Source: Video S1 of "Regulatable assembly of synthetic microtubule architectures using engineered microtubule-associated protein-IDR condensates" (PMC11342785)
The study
The authors work with TPPP, a small (24 kDa) microtubule-associated protein from oligodendrocytes, with one folded CORE domain flanked by disordered regions. They study purified TPPP and its variants in vitro and in mammalian cells, and use TPPP parts to build synthetic microtubule-binding proteins.

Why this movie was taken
It belongs to the basic in vitro description of drops made by full-length TPPP. There are no cells or microtubules. Purified human TPPP tagged with GFP (20 µM, made in E. coli) is in buffer with 20 mM HEPES, 50 mM NaCl, 3 mM DTT and 12% dextran as crowding agent, pH 7.4. Green is GFP-TPPP, imaged by confocal microscopy at 488 nm. It is a fluorescence recovery after photobleaching (FRAP) experiment: a defined region is bleached and its fluorescence is followed, about 5 min in total. Single panel. The printed clock runs from 00:00:00 to 00:04:58, read as h:min:s. The time and size of the bleached region are not stated. Scale bar 5 µm.

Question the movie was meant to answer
What happens to the GFP signal in a TPPP drop after photobleaching, and over what time?

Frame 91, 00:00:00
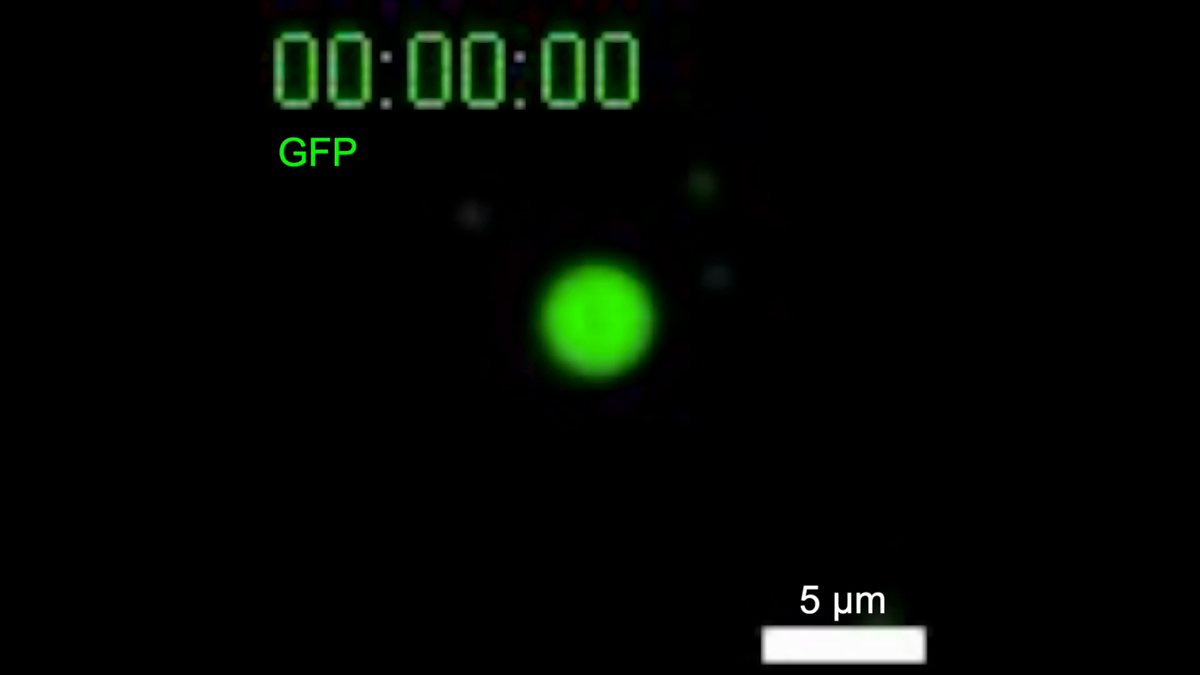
GFP-TPPP has separated from solution into a dense, protein-rich drop, about 3.5 µm across, surrounded by a dilute phase that looks nearly dark at this display setting. The only protein here is TPPP, so its own contacts must hold the drop together. Probably its disordered flanks and CORE domain make many weak, partly electrostatic bonds, which 50 mM NaCl leaves fairly strong, while dextran crowds the protein and favours condensation. In oligodendrocytes TPPP binds and bundles microtubules, and condensates of other microtubule-associated proteins can concentrate tubulin, but neither is present here.

The round outline fits a liquid shaped by surface tension, though a drop that rounded up and later gelled would look the same. Bleaching will separate these: it destroys GFP fluorescence without removing TPPP, so signal can return only if unbleached molecules move in, from the rest of the drop or from the surrounding solution. The speed and extent of return report how mobile TPPP is.

For now the drop is filled with GFP-TPPP almost evenly, with no dark bleached zone, so it appears to be in its pre-bleach state. The faint specks nearby may be much smaller or out-of-focus condensates.

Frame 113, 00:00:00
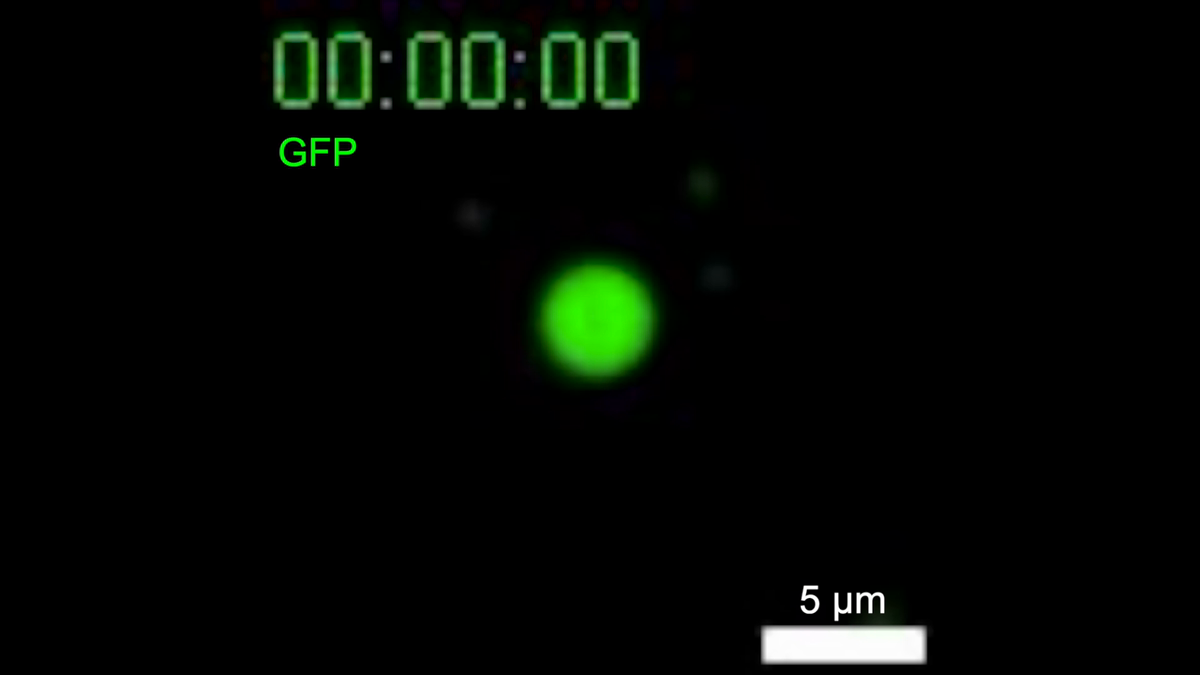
The TPPP drop cannot report anything new yet, because the recording is holding the same pre-bleach image: the clock still reads 00:00:00, GFP-TPPP still fills the drop evenly to the edge, and no bleached zone has appeared. This hold therefore cannot show whether the drop is stable over time or how fast TPPP moves inside it.

Even a real-time view would look still. In a liquid condensate, TPPP molecules would be swapping places and exchanging with the dilute phase all the time, but because every molecule carries the same GFP, that traffic is invisible until bleaching marks one group of them. This image therefore serves only as the baseline against which loss and return of signal can be judged.

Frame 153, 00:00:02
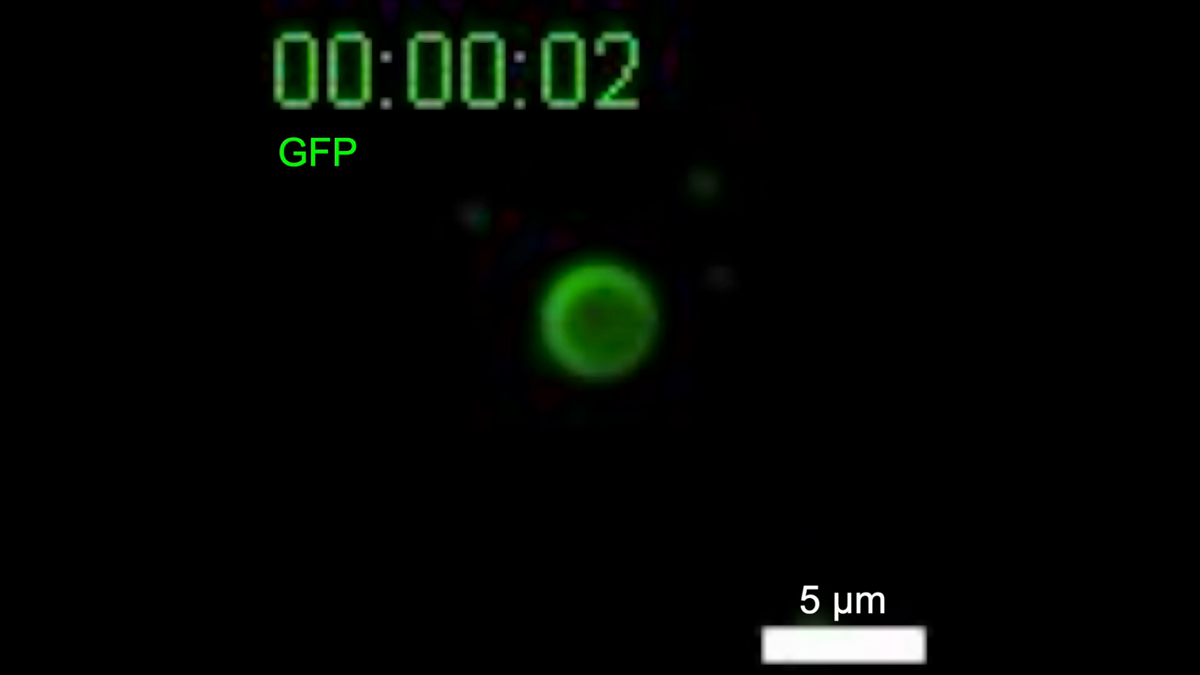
The GFP-TPPP in the middle of the drop has now been bleached, splitting one uniform population into a dark core and a still-fluorescent rim. The drop keeps its size and round outline, so TPPP has not left or dissolved; only its GFP has been destroyed. The bleached zone, roughly 2 to 2.5 µm wide, sits slightly off centre, leaving the thickest fluorescent shell on one side, and some signal remains in the core.

The rim is also clearly dimmer than before, while the faint specks nearby are little changed. Probably the bleaching light spread beyond its target, though bleached and unbleached TPPP may also have mixed during the pulse; one frame cannot separate these.

This loss limits what can follow. TPPP moving inward from the rim could even out the drop, but only at a lower brightness. Return to the original level would need fresh GFP-TPPP from the dilute phase, or from above and below if bleaching was incomplete there.

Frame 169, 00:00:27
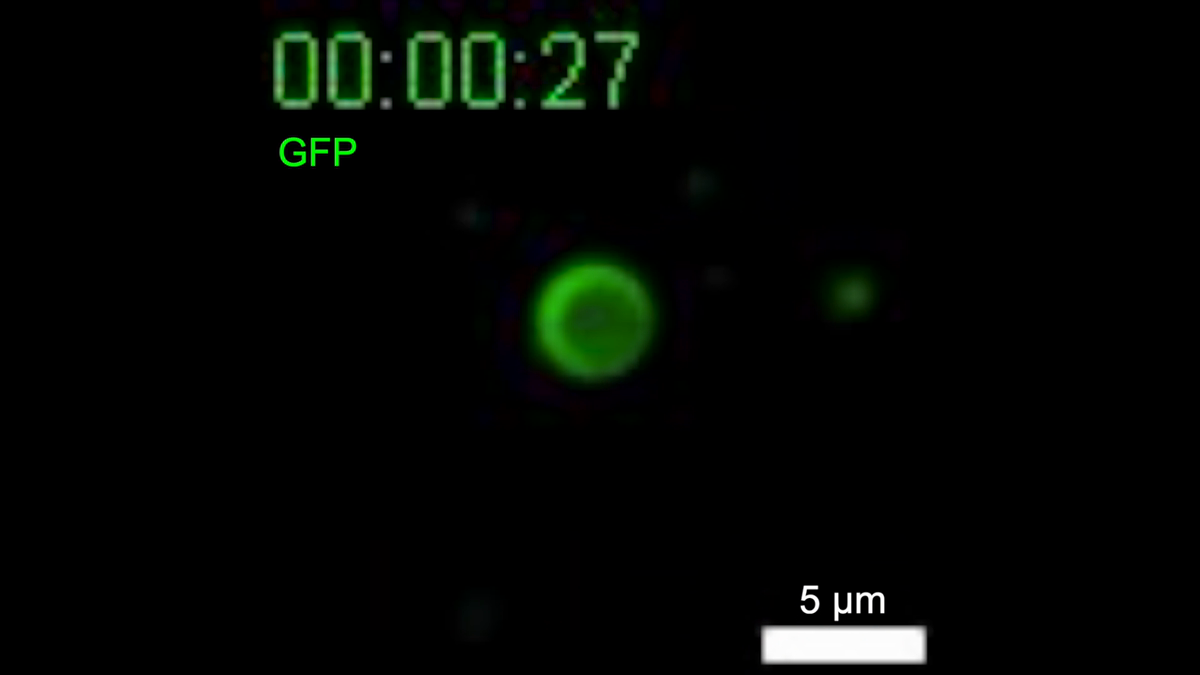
TPPP inside the drop shows no measurable mixing in the first 25 s. The border between the bleached core and the thickest part of the shell stays about 0.8 µm from the drop's centre and just as sharp, and the core stays at about half the shell's brightness. Free diffusion, as in a fluid drop, would have blurred that border, so TPPP probably diffuses at around 0.01 µm²/s or less, held by many contacts in a viscous or partly gelled network. This makes mixing during the pulse an unlikely cause of the earlier rim dimming; stray bleaching fits better.

The whole drop has nevertheless brightened by about a tenth, core and shell in nearly the same proportion. TPPP spreading inward would fill the core at the shell's expense, and uptake at the surface would favour the shell, so neither explains this by itself. Supply from less bleached layers above and below, a small focus change, or reversible switching of GFP, a known complication of FRAP (PMC4169462), could contribute.

Small fluorescent bodies, probably tiny TPPP condensates, drift through the solution; none is seen fusing with the drop.

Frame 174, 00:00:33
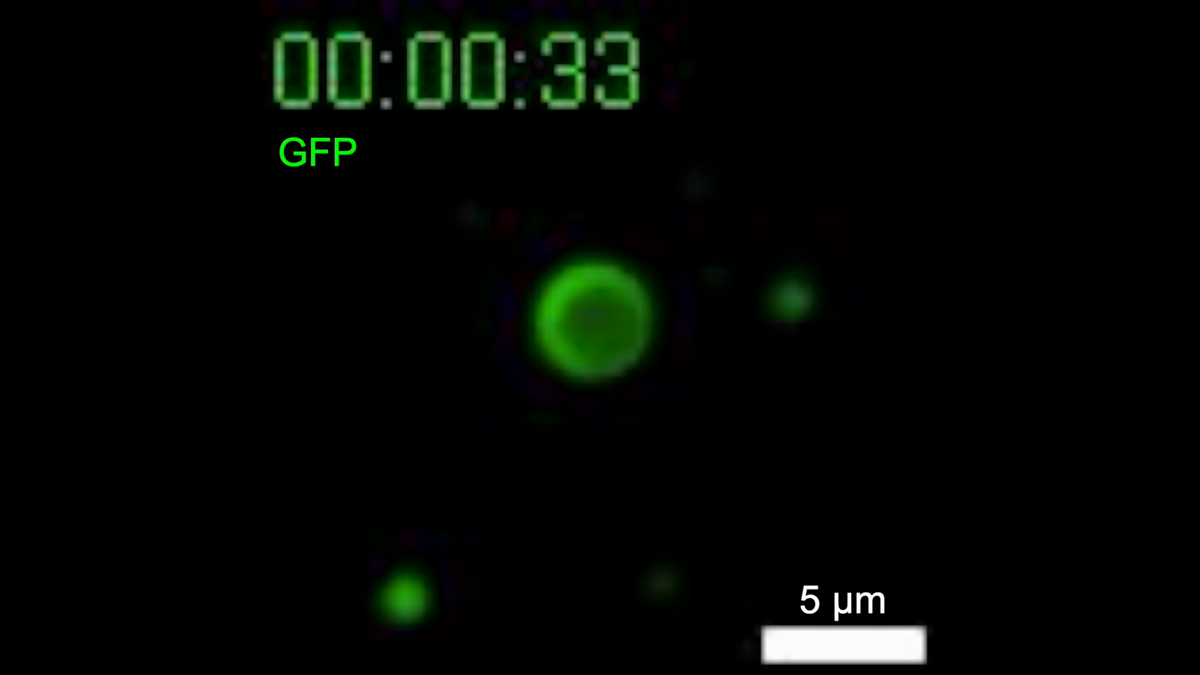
TPPP inside the drop is still barely mixing. About 31 s after bleaching, the core remains dark with a distinct border, and core and rim have each brightened by only 1–2% without changing their contrast. Six more seconds fit the slow diffusion inferred earlier, but cannot distinguish a very viscous liquid from a partly gelled one.

The clearer activity is in the surrounding solution. Two small TPPP condensates drift the same way at roughly 0.3–0.4 µm/s, one of them toward the large drop, and a third faint one has appeared. Their steady, shared direction suggests a gentle flow carrying them rather than random Brownian motion alone. Their brightening and fading probably reflect passage through the focal plane, not protein gain or loss. The large drop does not move with them, so it has probably settled on the glass.

The approaching condensate is still about 4 µm from the drop's edge, so it has delivered no unbleached TPPP by fusion.

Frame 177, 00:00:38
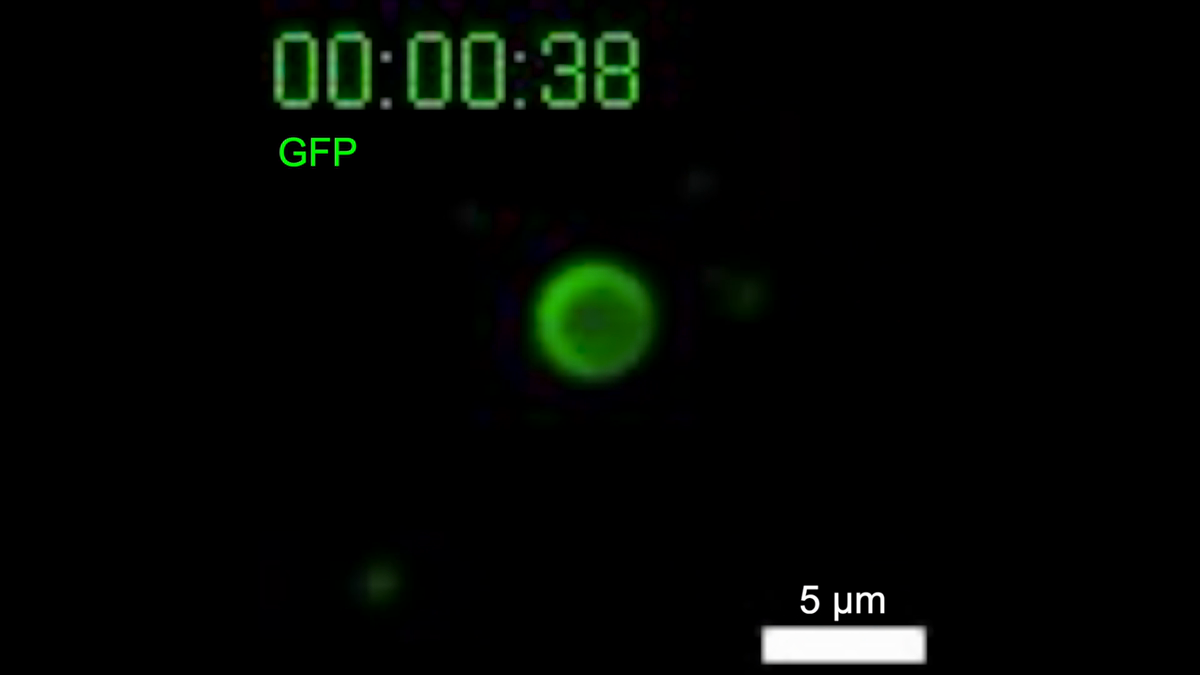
TPPP in the large drop still exchanges too slowly to refill the bleached core. About 36 s after bleaching, the core remains clearly darker than the rim. The core's border may be slightly softer beside the thickest part of the shell, where inward diffusion would show first, but the difference is close to flicker and does not yet count as recovery.

The small TPPP condensates keep moving the same way, at roughly 0.2–0.4 µm/s, which strengthens the case for a gentle flow. They dim at different moments (one first brightens briefly, another disappears), while the large drop stays sharp. Separate passages out of the focal plane explain this better than a general focus change or dissolution. A few faint specks do not drift, so like the large drop they are probably stuck to the glass.

The approaching condensate is now under 3 µm from the drop's edge and has not touched it, so fusion has still added no unbleached TPPP.

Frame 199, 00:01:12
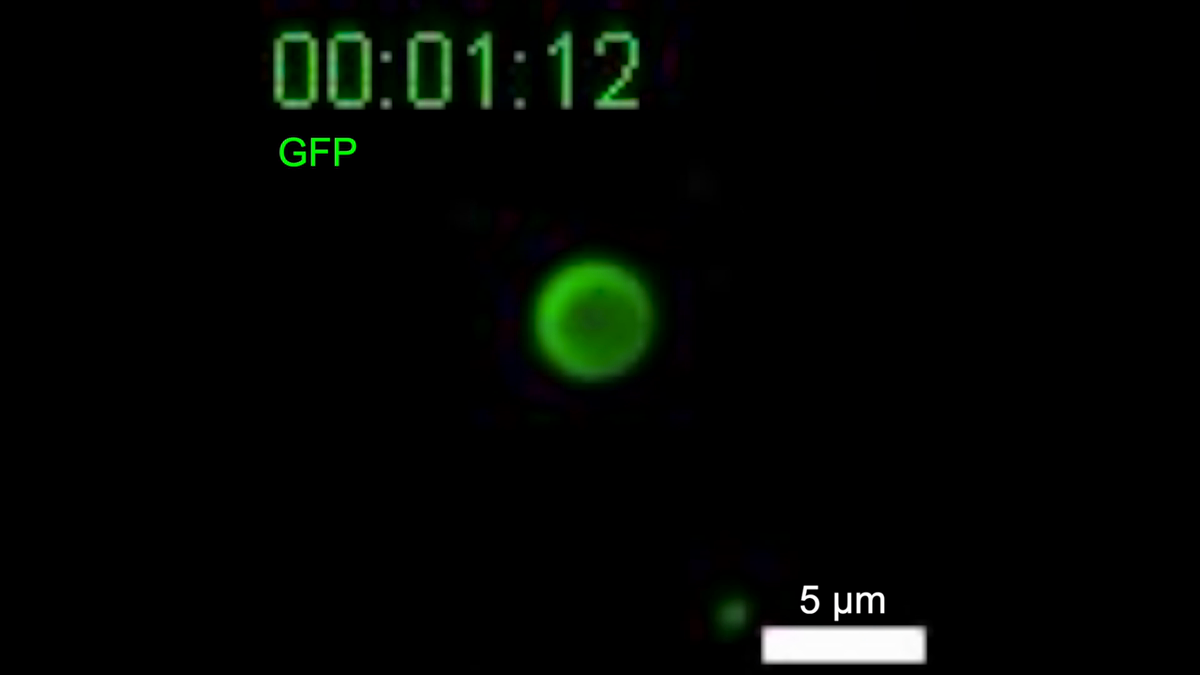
TPPP is starting to recover in the drop, but slowly. Since 00:00:38 the core has brightened by nearly a tenth and the shell by about half as much, raising the whole section from about 62% to 67% of its pre-bleach signal. About 70 s after bleaching, the core is still plainly darker than the rim, at about half the brightness of the thick shell, and its border has moved inward by less than 0.1 µm. At 0.01 µm²/s, TPPP would by now have spread over more than 1.5 µm and largely erased the core, so a few thousandths of a µm²/s or less is more likely. That fits a very viscous or partly gelled network, without choosing between them.

Because core and shell both gain, TPPP moving between them cannot be the only source. Fresh GFP-TPPP from the dilute phase, or from less bleached layers above and below, may be entering, though a slow focus change could add to it.

The stationary specks have faded, probably from imaging bleaching or a small focus shift; bleaching could hide part of the drop's recovery. The approaching condensate disappeared before any visible contact, and no bright patch appeared on the rim, so fusion was not seen. Other small condensates entered and left view separately.

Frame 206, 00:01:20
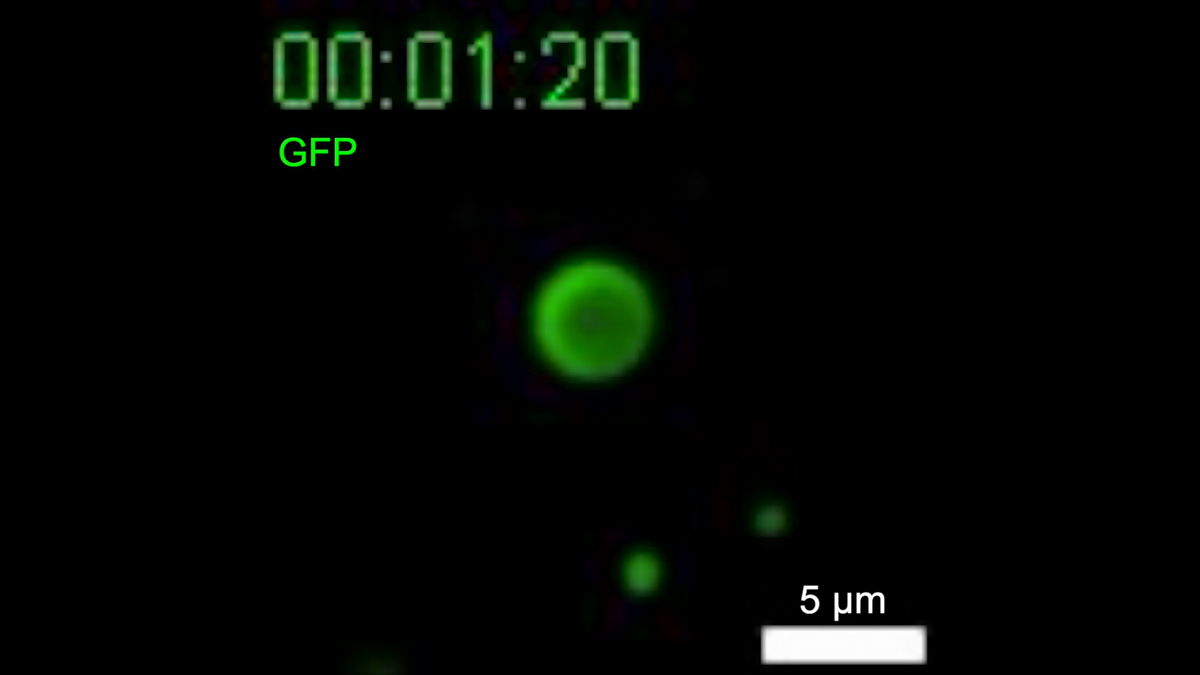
TPPP inside the large drop remains largely held in place: about 78 s after bleaching, the core is almost as dark as it was 8 s ago and its border has not visibly moved. Diffusion at a few thousandths of a µm²/s or less would change little in this time, so the interval fits that estimate without tightening it. The outline is also unchanged.

The solution outside is still moving. One small TPPP condensate, under about 1 µm across, travels some 3 µm in 8 s on a fairly straight path, at about 0.4 µm/s. A particle this size in viscous dextran would probably wander only up to about a micrometre by Brownian motion in that time, so flow is again the better explanation. It dims and then brightens, probably crossing the focal plane rather than losing and regaining protein.

Two more small condensates have come into view. The first is closer to the large drop, but its path should miss it by several micrometres, and no fusion is seen.

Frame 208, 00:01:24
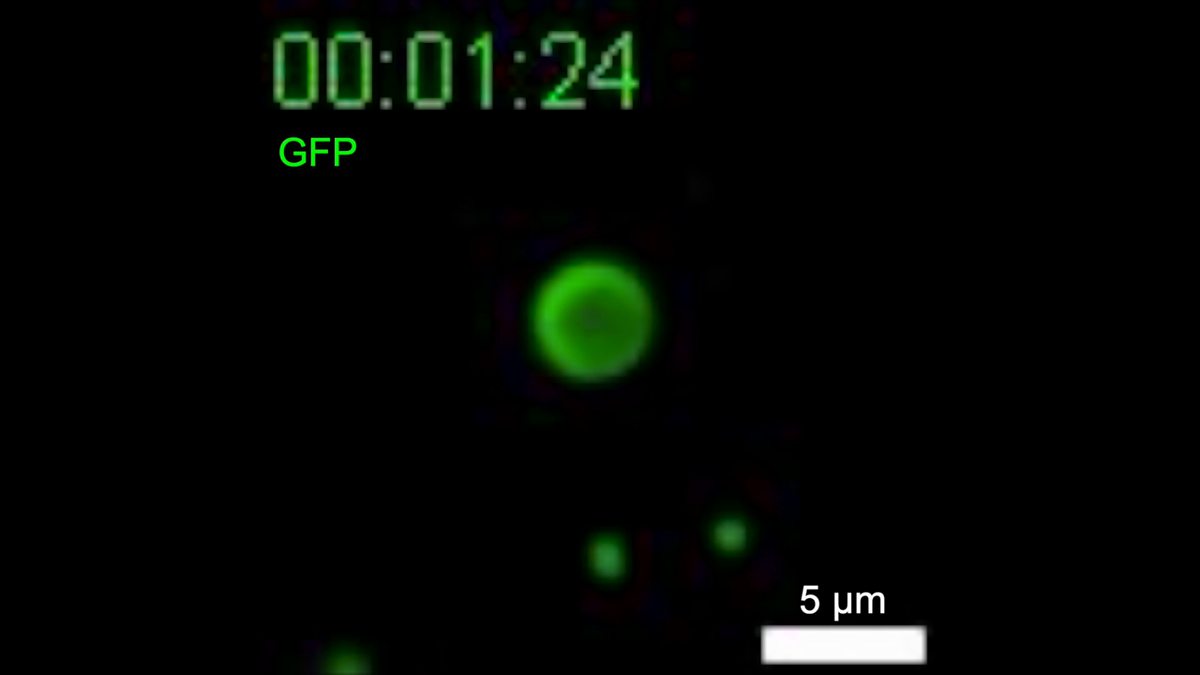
TPPP in the large drop stays effectively fixed over these 4 s, now about 82 s after bleaching: the core is still darker than the rim, its border has not moved, and the thick shell on one side remains brightest. The interval is too short to refine the diffusion estimate.

Outside, three small TPPP condensates each advance about 1 µm in the same general direction, at roughly 0.25–0.3 µm/s, so the gentle flow continues. Two of them also shift sideways in opposite senses, changing their relative position by nearly 1 µm, which uniform flow would not do. Brownian motion is probably superimposed on the drift. One dims and brightens again within the interval, again more likely a focal-plane crossing than protein exchange.

The nearest condensate remains more than 5 µm from the large drop's edge. None touch or fuse, so they deliver no unbleached TPPP to it.

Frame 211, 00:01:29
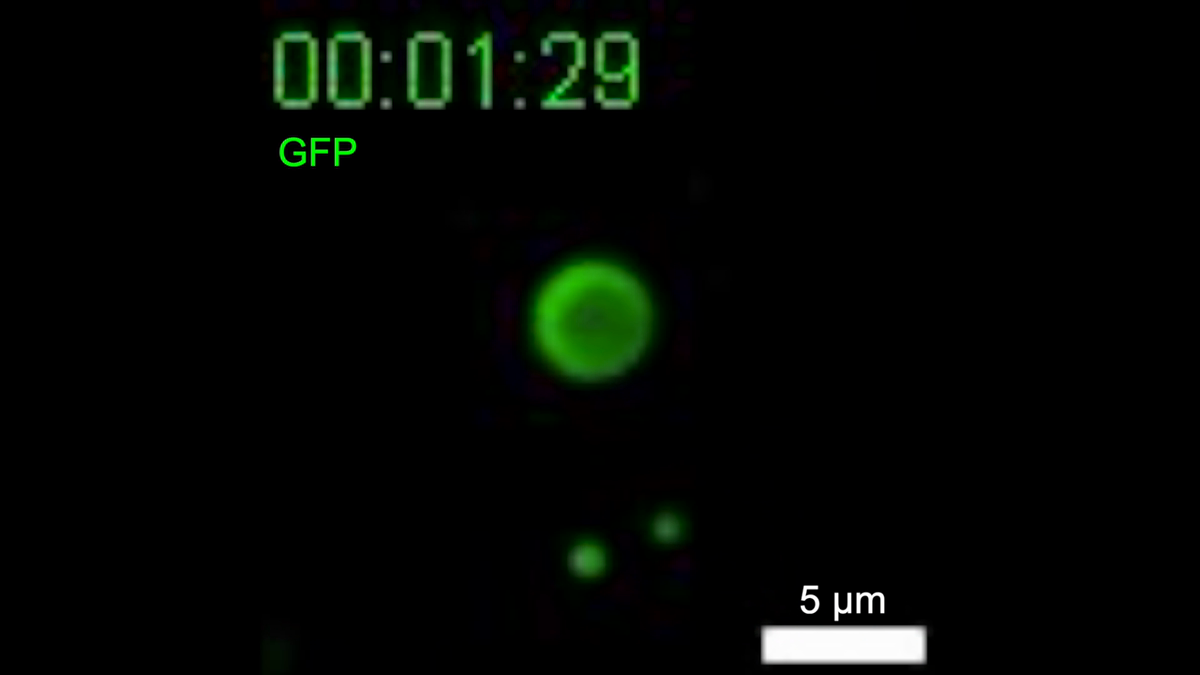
TPPP in the large drop still shows no measurable mixing: about 87 s after bleaching, the core is as dark against the rim as it was 5 s earlier, and the thick shell remains brightest. This short interval leaves the diffusion estimate where it was.

In the solution, the three small TPPP condensates keep drifting the same way but at clearly different speeds. Two advance about 2 µm (roughly 0.4 µm/s), while the third covers only about 0.6 µm. Brownian motion on top of a shared flow could account for this spread; alternatively, the slow one may lie nearer the glass, where flow is slower. The slow one dims and brightens again while the other two end dimmer, which again fits separate movements through the focal plane.

The uneven speeds bring two condensates from nearly 4 µm to about 2.6 µm apart, but they have not touched. Both remain about 5 µm from the large drop, so neither can yet reveal whether TPPP drops fuse.

